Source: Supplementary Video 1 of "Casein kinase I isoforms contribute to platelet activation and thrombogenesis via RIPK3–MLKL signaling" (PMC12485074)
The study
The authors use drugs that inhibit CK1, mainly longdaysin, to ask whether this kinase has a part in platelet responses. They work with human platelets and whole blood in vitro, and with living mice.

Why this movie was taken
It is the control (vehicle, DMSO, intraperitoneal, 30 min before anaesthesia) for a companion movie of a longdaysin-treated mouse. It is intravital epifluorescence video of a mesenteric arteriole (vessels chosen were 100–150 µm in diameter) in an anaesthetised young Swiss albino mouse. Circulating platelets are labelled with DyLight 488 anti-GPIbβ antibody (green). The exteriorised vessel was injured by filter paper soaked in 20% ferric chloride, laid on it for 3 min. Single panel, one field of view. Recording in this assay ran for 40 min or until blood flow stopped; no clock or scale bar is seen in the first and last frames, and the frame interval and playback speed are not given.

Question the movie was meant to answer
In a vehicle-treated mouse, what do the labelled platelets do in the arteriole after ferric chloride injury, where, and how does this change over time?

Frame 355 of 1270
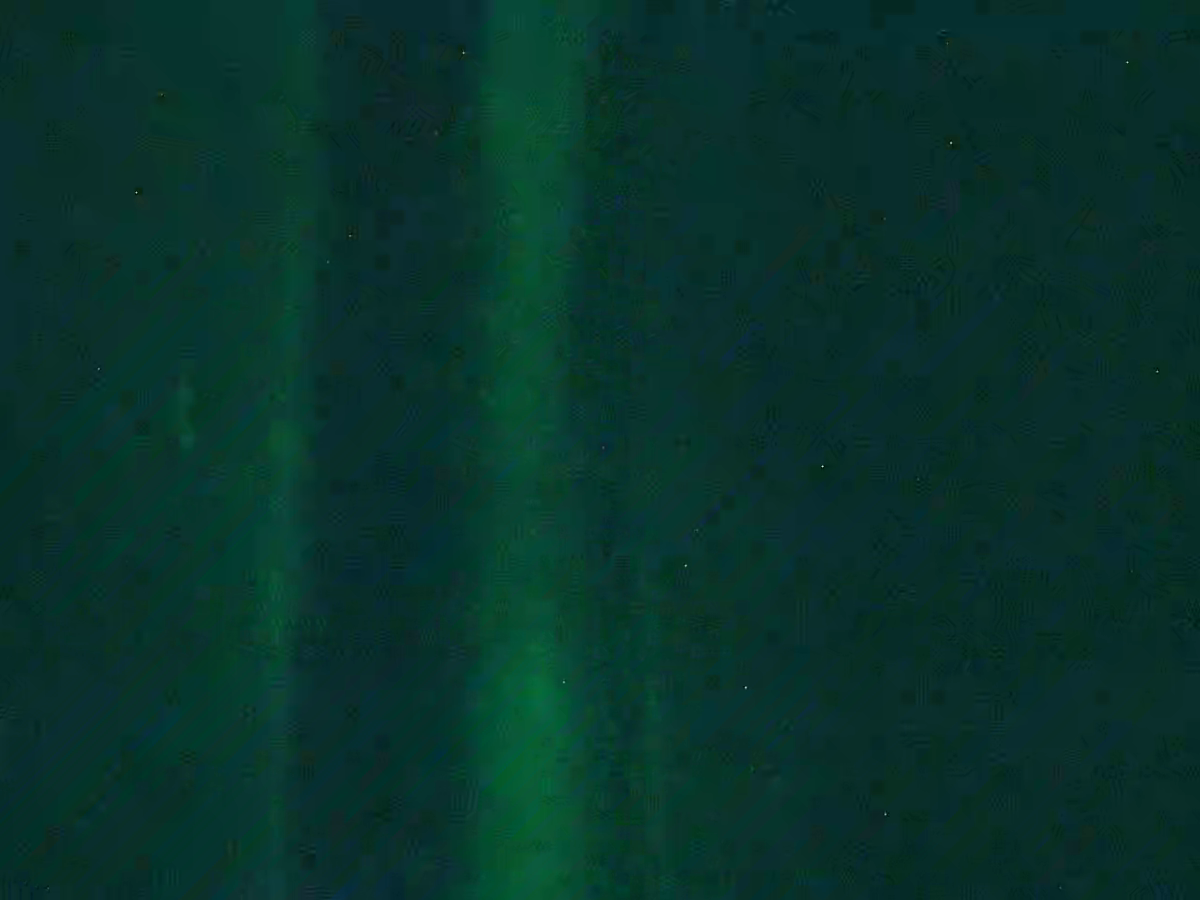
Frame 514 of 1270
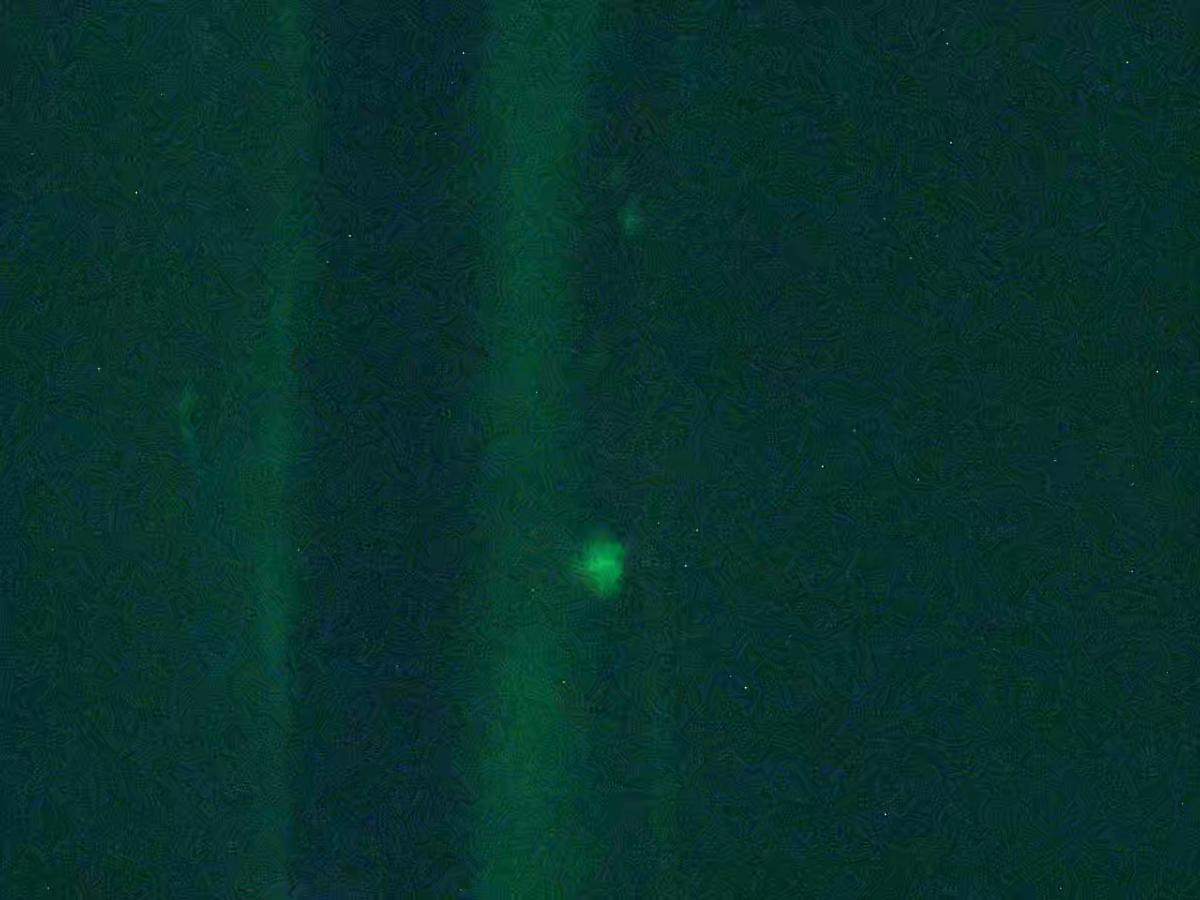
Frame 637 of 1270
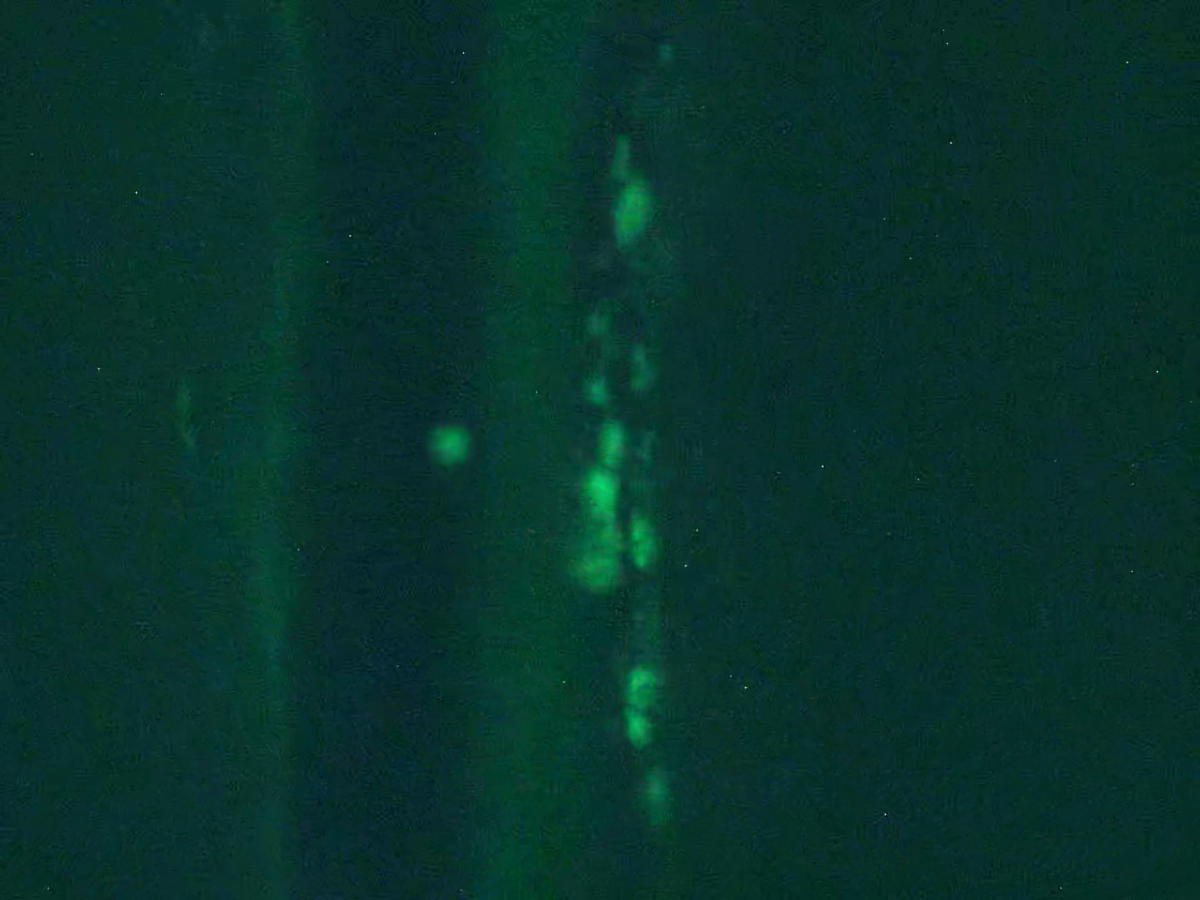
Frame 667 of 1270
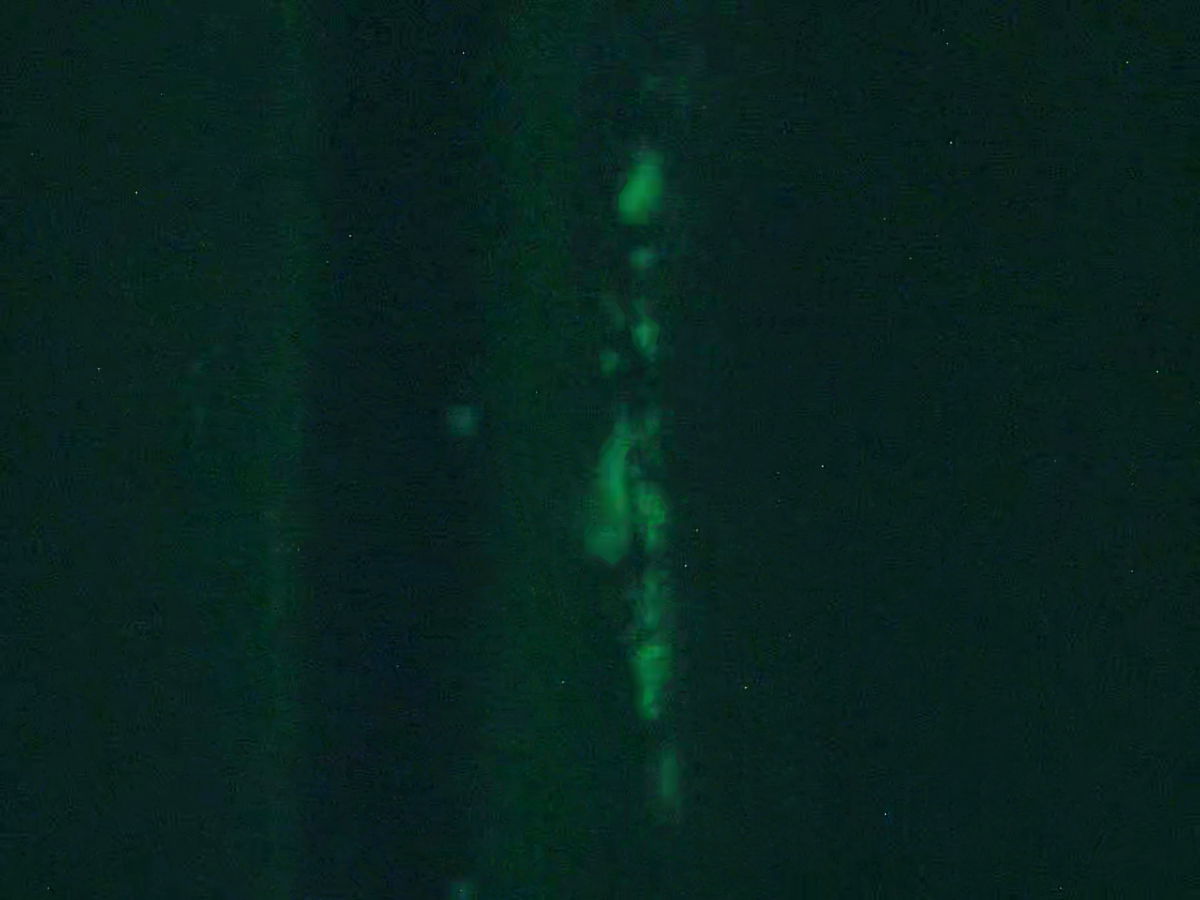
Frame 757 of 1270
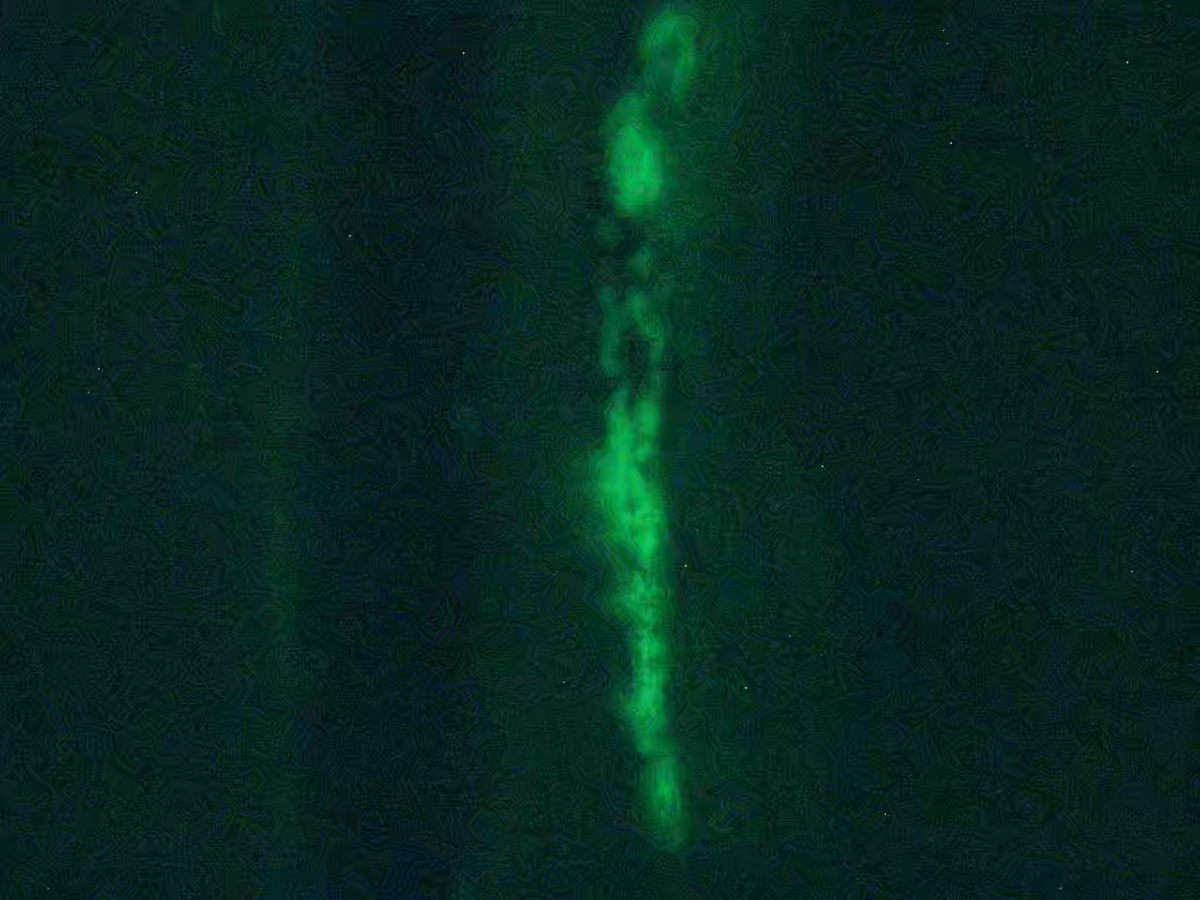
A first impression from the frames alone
A faint pre-existing axial line marks where one thrombus row later assembles. Seen: a thin, weak, straight labelled line runs along the vessel from at least 355-472, still visible at 544-581 before it is covered. The second row of clumps (581-667) and the tail that follows lie on or very near this line. The comparatively straight edge of the mature thrombus keeps about the same course, while most widening is toward the strip. The notes describe the rows and the straight edge but do not link them to the older line. Inference: the line could be a sparse platelet or antibody deposit on already damaged wall, a longitudinal fold of the inner elastic lamina, or a wall edge, so the thrombus would follow a template rather than a random site. An unrelated wall line overlapping in projection remains possible.

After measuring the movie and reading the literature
Faint line is probably the arteriole's wall edge
In one control mouse a faint line is visible before clotting and one of two rows of platelet clumps later lies along it, but the line is most simply the side wall of the arteriole, and the clumps as a whole did not clearly prefer it.

What this material cannot settle comes first: there is no wall marker or optical section, so the line cannot be identified directly, and the placement test did not clearly favour it.

After ferric chloride injury platelets collect in a narrow arteriole beside a wider dark vessel. The first reader saw a faint axial line that seems to mark where one row of clumps will form. The line is real. Averaging frames 355-436 recovers a smooth curve with 2.2 px scatter, with under 4 px drift, and it is in the preceding shot too.

The preference is weak. At one setting 6 of 10 new clumps lie within 15 px of the line, on its strip side; the other 4, including the first three, lie 34-60 px away. Two chance models were not rejected at any of eight settings. A third, an evenly covered vessel 110 px wide, was rejected at 4 of 8. A parallel line elsewhere always did as well or better. In the longdaysin movie p was below 0.05 at 1 of 8 settings. The claim therefore holds for one row picked after seeing it.

The mature clot is more informative. From frame 661 to 1045 its outer edge stays 13-16 px beyond the line, while its inner edge advances. This suits a clot resting on a wall on one side. Its outline follows the line, r up to 0.85, but follows the edge of the strip equally well, so this shows only that all run parallel to the vessel. The line lost signal between frames 357 and 517, which gives no support to gradual platelet deposition, although gain changes across splices limit this.

In early frames a dim trough lies between the strip and a right-hand band. The band matches the line at 3 of 4 heights once the field shift is corrected, but the trough is not darker than tissue further away. A similar line with a thrombus row beside it is present in the one other movie, 2 of 2 animals in all. In Fig. 5A the authors drew two white lines, unexplained in the legend; the right one in the control 10-min panel falls close to the faint line by my approximate reading.

I therefore infer, at about 75%, that the line is the arteriole's side wall seen edge-on. Which layer glows, and why, is untested. Ferric chloride injures the wall, and the laboratory calls these clots intramural, so a clot lying along the wall is expected. A template is neither needed nor excluded. No paper describing one appeared in abstract searches of open literature.

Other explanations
1. Local template (elastic-lamina fold, sparse platelet or antibody deposit) steering nucleation: about 10%. For: 6 of 10 clumps near the line at one setting, and p below 0.05 in 4 of 8 settings if the vessel is 110 px wide. Against: the first three clumps are 34-60 px away; other nulls not rejected in 0 of 16 tests below 0.05; line signal falls, not rises, over 357-517, although the ratio to the strip was higher after the 334-355 splices.
2. Unrelated tissue line overlapping in projection: about 10%. For: no depth information; tracking shared with the strip edge. Against: same arrangement in 2 of 2 animals.
3. Compression or display artefact: about 2%. For: few grey levels, visible blocks. Against: persists across shots with different gain on a smooth curve.
4. Some other arrangement, for example the line as a mid-vessel ridge within a wider vessel whose outline is the late halo: about 3%. For: halo on both sides in late frames. Against: one-sided growth of the clot and the authors' outline.

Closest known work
PMC12485074 (source, opened): same movies; Fig. 5A outlines the vessel and shows the clot against one outline. Not there: the faint line itself.
PMC9629830 (opened, passages), the nearest other paper: same laboratory and assay (DyLight 488 anti-GPIb-beta, 100-150 micrometre mesenteric arterioles, 10% ferric chloride); calls the thrombi intramural. Differs: different drug; the passages read mention no line. Its figures and videos were not viewed.
PMC4116643 (opened, passages): ferric chloride on the outside of the carotid injures the wall, denudes endothelium and exposes matrix, so wall-attached clots are expected. Differs: carotid, no line.
PMC7487362, PMC3554626 (not opened, abstracts): lumen wrinkling by, and holes in, the elastic lamina; no link to a visible line.
Left as new: only that the wall edge can be faintly seen before clotting in these two movies.

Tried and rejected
Phase correlation in movie 2 gave a false 235 px vertical shift because the pattern is nearly constant along the vessel; lateral peak positions were used. Line contrast after frame 559 was contaminated by a clump at y 801. Edge offsets after 1054 dropped because the field moved. Frame-to-frame variance as a flow map was uninformative in compressed video. Outer-edge stability in movie 2 was drift-affected. The edge-to-line correlation was withdrawn as specific evidence when the strip edge correlated as well. An earlier draft misstated the parallel-shift count; it is 48 px in 5 of 8 and 18 px in 3 of 8.

